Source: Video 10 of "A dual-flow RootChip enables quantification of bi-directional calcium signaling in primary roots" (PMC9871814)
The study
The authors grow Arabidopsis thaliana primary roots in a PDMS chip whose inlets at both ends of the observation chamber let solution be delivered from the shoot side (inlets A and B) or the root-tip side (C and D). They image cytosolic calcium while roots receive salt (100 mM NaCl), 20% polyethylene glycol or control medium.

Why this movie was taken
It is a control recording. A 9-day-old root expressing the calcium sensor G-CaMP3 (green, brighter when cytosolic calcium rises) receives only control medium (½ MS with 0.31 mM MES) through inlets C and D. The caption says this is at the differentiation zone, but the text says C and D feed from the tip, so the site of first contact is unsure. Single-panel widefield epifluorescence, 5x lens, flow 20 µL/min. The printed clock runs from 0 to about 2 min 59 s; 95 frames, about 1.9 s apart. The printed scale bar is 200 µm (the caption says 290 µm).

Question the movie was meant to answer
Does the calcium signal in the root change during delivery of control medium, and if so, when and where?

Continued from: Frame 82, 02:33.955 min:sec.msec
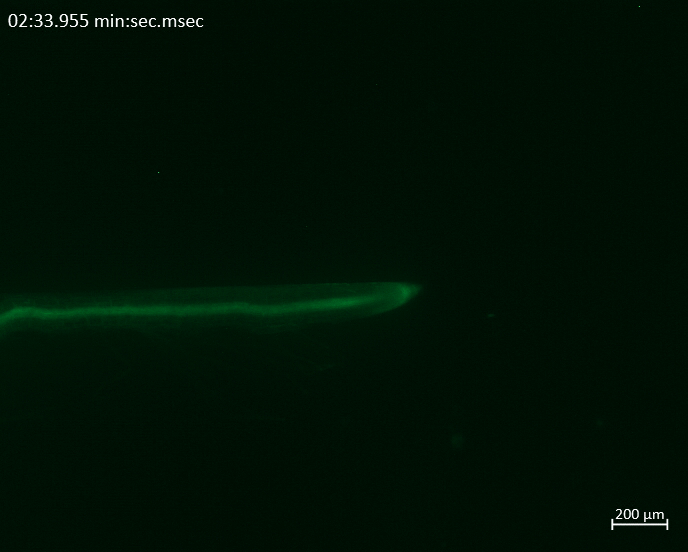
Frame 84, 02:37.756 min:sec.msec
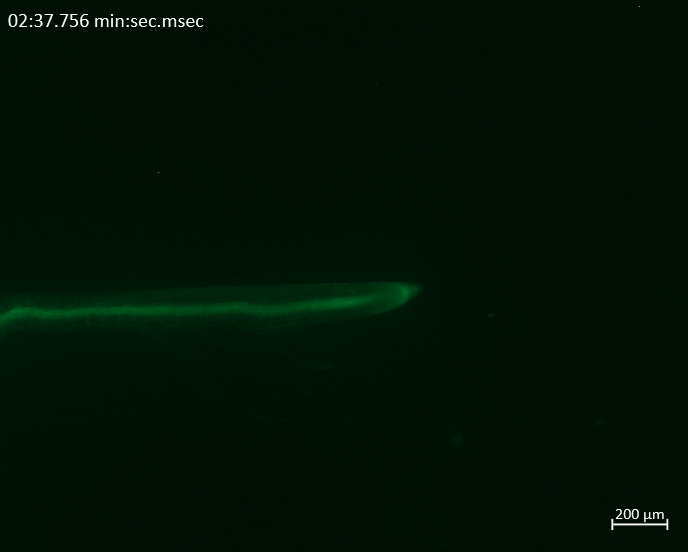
The spot about 1.3 mm behind the tip is nearly back at its starting signal, completing a rise and fall of under a minute, while the outer cells near the first root hairs stay about 17% up. G-CaMP3 signal keeps its pattern in the stele, meristem and cap boundary, and no front crosses the epidermis or cortex.

The stele also offers a check on signals from elsewhere in the plant. In Arabidopsis generally, wounding sends calcium signals through the vasculature, aided by glutamate receptor-like channels, so a disturbance of the shoot or older root could enter here along the stele rather than from the surface. No brightening runs along the stele from the shootward end, so such a signal has probably not reached this stretch. The scattered sites in outer tissue are therefore more likely local in origin, either a weak effect of the medium or flow, or spontaneous.

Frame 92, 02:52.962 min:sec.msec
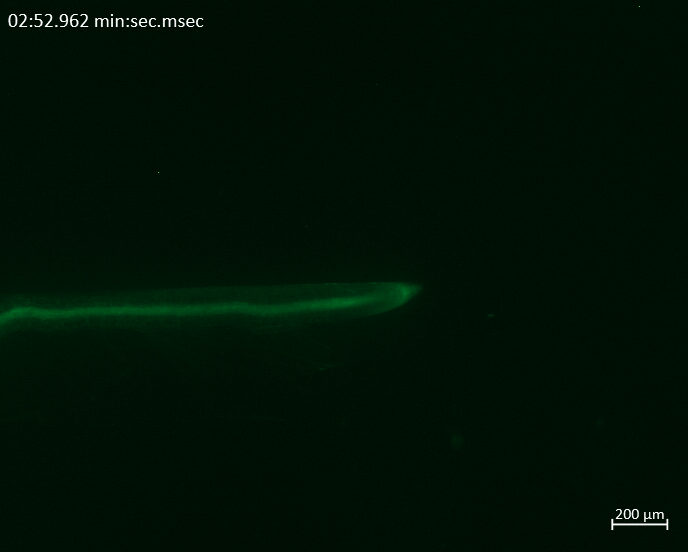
Most of the root stays at resting calcium close to the end of the recording, but the scattered activity in outer tissue goes on. The spot about 1.3 mm behind the tip is back at its start. The one near the shootward end rises again, to almost a fifth above its start, and cells just shootward of the first bright group, about 0.6 mm behind the tip, gain more than a tenth. That last step may be slow recruitment of a neighbour or cells coming into focus. The stele, meristem and cap boundary keep their G-CaMP3 pattern and no fast front appears.

The comparison helps separate delivery from solute. In Arabidopsis generally, sodium binds sphingolipids (GIPCs) made by MOCA1 at the cell surface, which leads to calcium channel opening, whereas PEG draws water out of the cells. Control medium adds neither cue. If about 58 µL has now been delivered, flow alone is probably not enough to start a coordinated calcium signal, so the waves under salt or PEG with these inlets point to the solute. This is one root.

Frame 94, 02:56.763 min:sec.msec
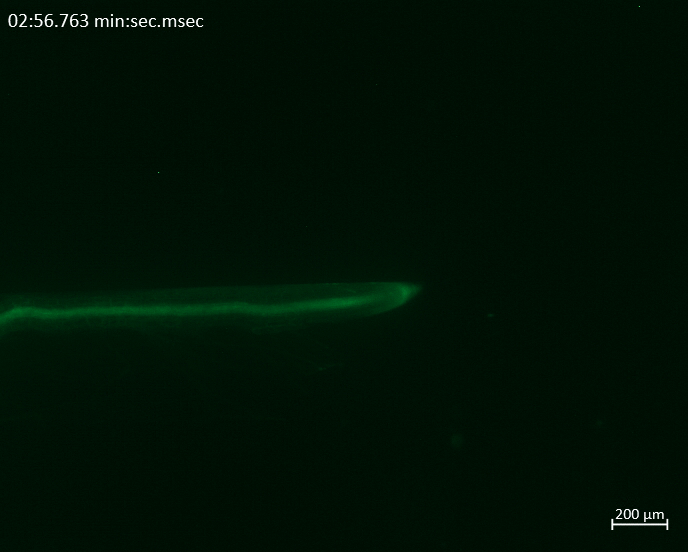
Most of the root did not visibly change over these four seconds, so its cells probably remain at resting calcium with the recording almost over. G-CaMP3 signal keeps its pattern in the stele, meristem and cap boundary, and no front enters the epidermis or cortex from the tip or the shootward end. The outer cells about 0.6 mm behind the tip continue to gain slightly.

The persistent signal also suggests that the cells stayed largely intact. In plant cells generally, a torn plasma membrane lets calcium flood in and then lets cytosolic protein leak out, so damaged tissue should flare and then darken. The cells that brightened did so modestly and did not darken below their start.

For the movie's question, the answer so far is no coordinated calcium response anywhere along this stretch, but small, separate rises in a few outer cells from about 75 s onward. They could reflect weak stimulation by the medium or flow, spontaneous activity or, in part, focus.

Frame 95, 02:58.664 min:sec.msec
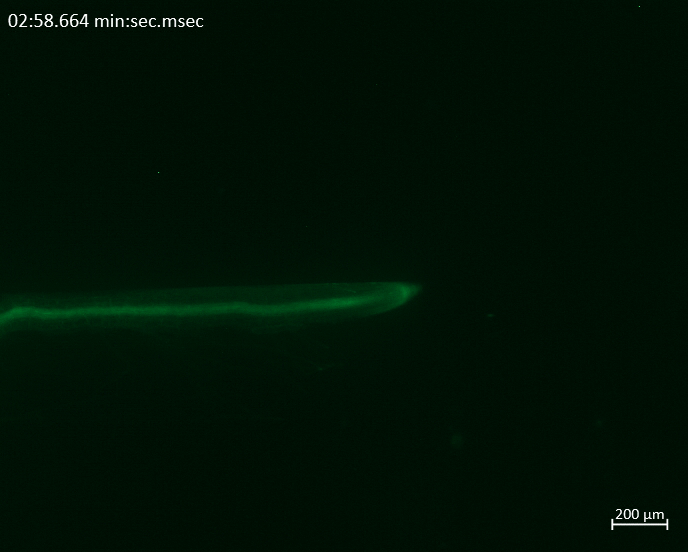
The root ends the recording with most of its cells probably still at resting calcium. G-CaMP3 signal keeps its pattern in the stele, meristem and cap boundary, and no front crosses the epidermis or cortex in these last two seconds. The outer cells near the first root hairs remain about 15% above their start, and those just shootward of them about 20%.

Across nearly three minutes, then, there is no burst or wave, only small rises that come and go separately in a few outer cells of the differentiation zone. The simplest reading is that delivery and control medium open too few channels to recruit neighbours, while a few surface cells fluctuate or respond weakly. The tip has probably advanced by about 1.6 µm relative to the mature root, so the root seems to be elongating slowly. Arrival of the medium is inferred from the sibling recordings rather than seen, the sensor cannot fully separate calcium from focus, and this root receives no positive stimulus.

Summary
The root's cells keep cytosolic calcium low by pumping out what leaks in. When stress opens enough channels, calcium enters within seconds, and neighbouring cells can relay the signal as a wave. G-CaMP3 would brighten during a large rise.

This root showed no burst or wave. From 0 s to 2 min 59 s its signal stayed strongest in the stele and at the cap boundary and dim in epidermis and cortex. A uniform dimming of about 5%, mostly in the first 15 s, was shared by the surroundings, so lamp or bleaching is likelier than falling calcium.

From about 75 s, small groups of outer cells brightened separately. Cells half a millimetre behind the tip, where the first root hairs arise, gained about a third by 2 min, then fell to about 15%. A spot 1.3 mm behind the tip rose 23% by 2 min 15 s and returned to its start. Pumps probably confined these rises. One hair tip fluctuated about every 25 s. The tip probably advanced about 1.6 µm.

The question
The movie answers this mostly. There is no coordinated calcium response along the visible root: stele, meristem and cap stay within about 3% after the early dimming. In the study's salt and PEG recordings through the same inlets, the tip brightens by 60 to 90%, starting about 10 to 25 s in, so such a response would have been seen and the medium had probably arrived.

There are, however, small local rises in the differentiation zone from about 75 s to the end. They may be weak responses to the medium or its flow, since a drop of half-strength MS can raise calcium in root surface cells (PMC7503278), or spontaneous. Some outlines sharpen there, so focus may contribute, though it explains poorly why one site falls while another rises. Arrival is inferred, not seen, and this root gets no positive stimulus.

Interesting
1. A few outer cells brighten independently without recruiting neighbours (moderately sure this is calcium). A ratiometric sensor or a calcium-insensitive reference protein, imaged before, during and after flow, would separate calcium from focus and show whether flow causes it.

2. One root hair's tip brightens about every 25 s, as in growing hairs, whose calcium peaks two to four times a minute (PMC9359386). The signal is faint (moderately sure). Faster imaging at higher magnification, with hair length tracked, would test whether it accompanies growth.

3. The cap, touch-sensitive in other work, stays quiet. Flow there may be below its mechanical threshold, or the cells may have adapted to earlier flow (low confidence). Tracer dye in the medium, stepped flow rates and a final touch or salt stimulus to the same root would test this.

